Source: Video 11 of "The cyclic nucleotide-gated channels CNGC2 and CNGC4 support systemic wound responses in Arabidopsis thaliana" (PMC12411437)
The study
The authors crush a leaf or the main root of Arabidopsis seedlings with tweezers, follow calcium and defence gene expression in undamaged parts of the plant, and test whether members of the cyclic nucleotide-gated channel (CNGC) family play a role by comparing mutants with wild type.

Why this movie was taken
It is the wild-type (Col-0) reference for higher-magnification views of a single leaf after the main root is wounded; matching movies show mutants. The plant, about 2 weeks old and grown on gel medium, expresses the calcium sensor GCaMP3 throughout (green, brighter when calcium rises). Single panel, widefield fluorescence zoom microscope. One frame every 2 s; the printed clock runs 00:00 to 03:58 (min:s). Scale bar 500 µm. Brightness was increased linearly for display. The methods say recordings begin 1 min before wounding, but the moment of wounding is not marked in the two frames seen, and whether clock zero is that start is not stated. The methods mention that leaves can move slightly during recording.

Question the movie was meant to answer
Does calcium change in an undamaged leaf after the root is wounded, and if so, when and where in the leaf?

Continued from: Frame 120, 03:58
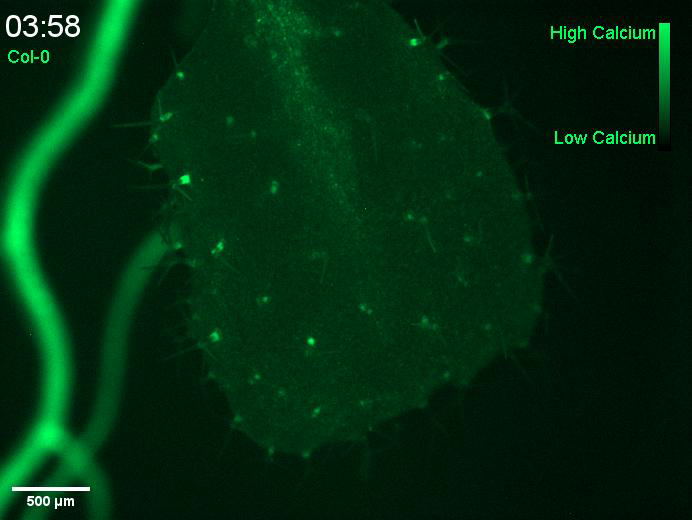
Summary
The leaf receives a signal from elsewhere in the plant through its vasculature, and its cells turn that signal into a brief rise in cytosolic calcium. GCaMP3 stayed low in the blade until a jolt between 00:58 and 01:00, probably the root crush. The neighbouring root-like organ brightened from about 01:04, first near its fork. The midrib followed from the petiole end at 01:16, and the basal side veins at 01:20 to 01:22. By 01:42 most of the vein network was lit, and by 02:00 the signal had reached the tip. It ran at about 0.2 mm/s along the midrib, 0.1 mm/s in side veins and 0.03 mm/s near the tip. It then crept into neighbouring mesophyll, slowing from about 4 to below 1 µm/s. Vein cores dulled before their flanks, probably as pumps and exchangers overtook a falling influx. The base cleared before the tip. Trichome bases brightened separately and late, from about 02:12. By 03:58 the blade was near rest, while the midrib near the petiole, some trichome bases and the root-like organ were still raised. Glutamate, pressure and channel opening are likely drivers from other work, but none was measured here.

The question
Yes, calcium rises in the undamaged leaf. The movie answers clearly where and in what order, but only partly when, because the wounding is out of view and its time is inferred from the jolt. The blade is at rest at 00:00 and still at 01:10. The first response appears in the petiole-end midrib about 16 seconds after the jolt, most veins are lit at 01:42, and mesophyll beside them has joined by 02:26, leaving many island centres near rest. Recovery of the blade is nearly complete at 03:58. The order from petiole to tip supports vascular delivery. Wild type alone cannot show whether CNGCs take part; in the matching cngc2-1 and cngc4-1 movies veins still light, so neither gene is strictly needed for a wave, but one leaf each gives no measure of variation.

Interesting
First, the largest basal islands stay near rest although their veins light first. The signal may be used up or diluted within a few cells of a vein. I am confident of the pattern, less of the cause. Applying glutamate directly to these islands, or imaging an apoplastic glutamate sensor, would show whether those cells can respond.

Second, one mid-blade veinlet is only a faint line from about 01:36 and strengthens and broadens from about 01:50, after its neighbours. It may carry or release less signal. I am moderately sure; a tracer dye in the same leaf, followed by cleared vein anatomy, would test this.

Third, trichome bases brighten two- to fourfold after the mesophyll has begun to recover, each with its own timing, and several then fade. A late calcium rise in trichome or socket cells is likelier than refocusing, because their total light rises and neighbours are out of step. The trigger could be the vein signal or strain as the blade curls. The blade narrows by roughly 200 µm between 01:10 and 03:58, but at 1.2 µm/s this is close to its rate before the jolt, so it gives little support for a wound-driven movement. Higher-magnification imaging at fixed focus, with sham pulls without crushing, would separate these.

